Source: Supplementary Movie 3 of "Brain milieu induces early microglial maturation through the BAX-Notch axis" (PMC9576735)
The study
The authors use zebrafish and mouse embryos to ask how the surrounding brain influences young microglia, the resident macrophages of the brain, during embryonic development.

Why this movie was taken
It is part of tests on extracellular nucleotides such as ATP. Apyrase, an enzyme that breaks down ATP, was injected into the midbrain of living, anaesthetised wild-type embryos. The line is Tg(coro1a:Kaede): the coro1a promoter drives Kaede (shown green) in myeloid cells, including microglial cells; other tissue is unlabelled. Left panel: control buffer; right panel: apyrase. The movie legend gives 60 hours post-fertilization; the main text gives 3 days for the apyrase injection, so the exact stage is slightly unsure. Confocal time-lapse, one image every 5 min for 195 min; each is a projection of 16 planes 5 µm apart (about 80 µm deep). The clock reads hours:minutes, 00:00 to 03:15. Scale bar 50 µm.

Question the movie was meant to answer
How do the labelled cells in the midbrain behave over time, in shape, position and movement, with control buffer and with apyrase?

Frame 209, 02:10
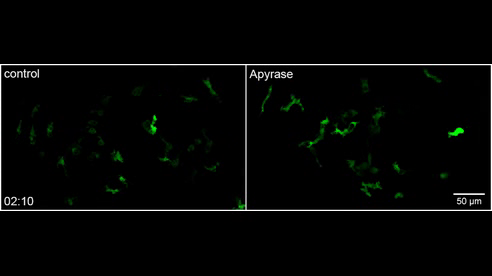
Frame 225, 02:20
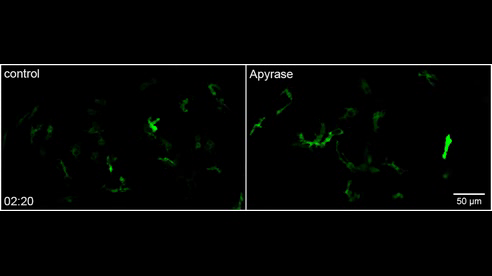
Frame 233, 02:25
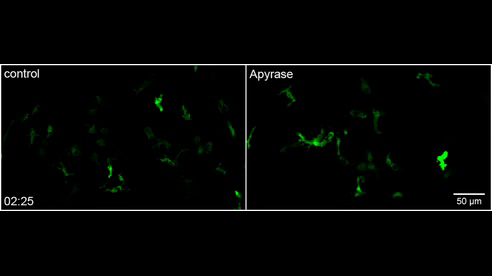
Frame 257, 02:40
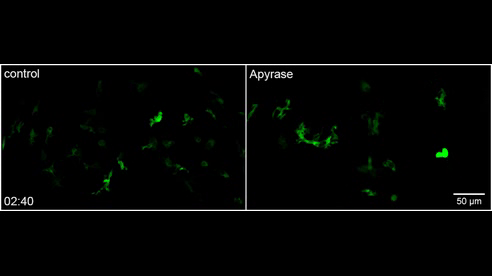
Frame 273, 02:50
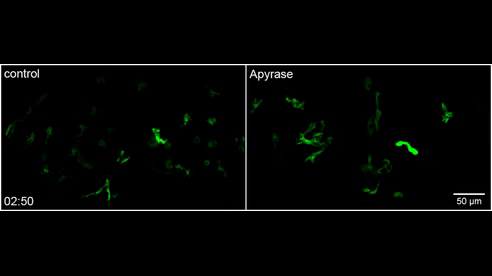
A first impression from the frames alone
The very bright cell turns toward a dim labelled body, reaches it, and the body is lost from view as the cell pauses. Seen: a dim round body about 10 µm wide appears by 02:05 and stays almost in place until about 02:30. The bright cell changes axis at 02:15-02:20, extends straight toward it, reaches or nearly reaches its edge at 02:25-02:30, then draws back and becomes compact. By 02:40 the body is not visible. The notes described this as a random turn and a pause. Inference: the cell may have inspected or engulfed a dying Kaede-positive cell or fragment, in which case its route was targeted. Against this, the body was already fading before contact and may have left the imaged depth.

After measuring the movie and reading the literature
Bright cell meets an already fading dim body
In one fish brain injected with an ATP-destroying enzyme, one very bright immune cell came within about 9 µm of the centre of a small dim labelled body that then vanished, but the body had lost over half its light while the cell was still 30 µm away, and the film cannot tell a chance pass from an inspection or a meal.

Depth, uptake and death of the body cannot be tested here: there are no z-planes, the cell is saturated and there is no death marker. What follows is one event in one embryo.

In the apyrase embryo a very bright coro1a-Kaede cell roams a lobe nearly empty of other labelled cells. The first reader saw it turn to a dim body, reach it and pause as the body vanished, and suggested that it had sought, inspected or eaten a dying cell.

The movement is real. From 02:05 to 02:30 the nearest bright pixel goes from 77 to 8.6 µm from the body's centre. The cell stretches (aspect ratio 1.4 to 5.5), draws back, and makes two of its slowest steps here. The two objects never overlap in the projection.

The body was changing before the cell came. It is brightest when first seen, at 02:05, and by 02:20, with the gap still 30 µm, it has lost 57% of its signal unthresholded, 72% thresholded. It shifts about 16 µm and grows a faint lobe before contact. The last dim trace is beside the bright cell, though faint enough to be video residue. This suits an object leaving the imaged depth, but a dying cell could fade too; the cause is inferred, not seen.

Several measurements speak for targeting. Random bodies 50-100 µm away are approached this closely in 4.0% of trials. While the body was visible, 4 of 5 steps pointed within 45 degrees of it, against 4 of 15 otherwise. In this panel 3 of 4 dim objects near a bright cell were lost by the next image, against 33 of 213 elsewhere; without this event it is 2 of 3. My check for untouched vanishing bodies in this movie found only 1 clean case of 5. Against targeting, the directional tests were made after choosing the event, and Movie 7 shows no excess loss near bright cells: 7 of 37 against 195 of 989.

I keep a near-pass without uptake as likeliest, about 65%, with inspection at about 20% and uptake at about 10%.

The paper does not describe the encounter. Its text says only that cells move away after apyrase; Supplementary Fig. 3e shows longer tracks and Supplementary Fig. 5m-n only stained fish. Uptake of microglial debris by other microglia is already shown in larval zebrafish (opened). If this were uptake it would be that known kind of event, less well proved. The original z-planes would settle the depth question.

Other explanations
1. Targeted inspection without uptake, about 20%. For: measurements (a)-(c) above. Against: one case, chosen because it looked aimed; the same cell turned often, 3 of 8 steps before the body existed also pointed within 45 degrees of its future place; depth unknown.
2. Engulfment of a dying labelled cell or fragment, about 10%. For: last clear sighting at closest approach (02:30), gone in the next image; 3 of 4 near losses in this panel. A dying cell could also fade before being eaten, so early fading does not exclude it. Against: no overlap, no visible inclusion (not testable), faint last signal outside the cell, no excess in Movie 7.
3. Bleaching of a fixed fragment, about 3%. Against: the body moved, and the neighbouring upper cell kept its signal (3185 to 3583, 02:05-02:25).
4. Compression or display artefact for the whole event, <2%. Against: about 100 grey levels over a zero background, present in six separate images.

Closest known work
PMC11524473 (opened by passages): in 3-5 dpf zebrafish brain, labelled microglia die and other microglia take up the debris, shown with photoconverted Eos; stationary labelled debris is quickly removed. Same: one labelled myeloid cell and a labelled body in larval brain. Differs: uptake proved by colour there, not here; no apyrase there. Left as new: at most one unproven approach under apyrase.
PMC9674339 (abstract only): microglia engulf one apoptotic neuron at a time with branches; the target is a neuron.
PMC4553390 (abstract only): microglia engulf laser-killed spinal neurons; induced death.
PMC1716176 (abstract only): neutrophil cannibalism in mouse lung; relevant only if this cell is a neutrophil, which is unknown.

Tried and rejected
Withdrawn from my first draft: that similar bodies often come and go untouched in this movie. Checked image by image, only 1 of 5 holds. The 01:10 body lies about 7 µm from where the bright cell's edge was at 01:05, and the 03:00 body about 16 µm from its edge at 02:55; (275,137) probably moved; (380,188) is part of a cell process.
Loss rates (88 of 620 away from bright cells in Movie 3; control near class 0 of 2, apyrase near class 3 of 4) count object-images, not tracked cells, and include movement, so they are weak. The detector does find this event (446,174 at 02:30).
Uptake inside the bright cell: not measurable, saturated. Faint lobe as proof of escape: downgraded, possible codec residue. First random test allowed other bright cells and was replaced by a check.

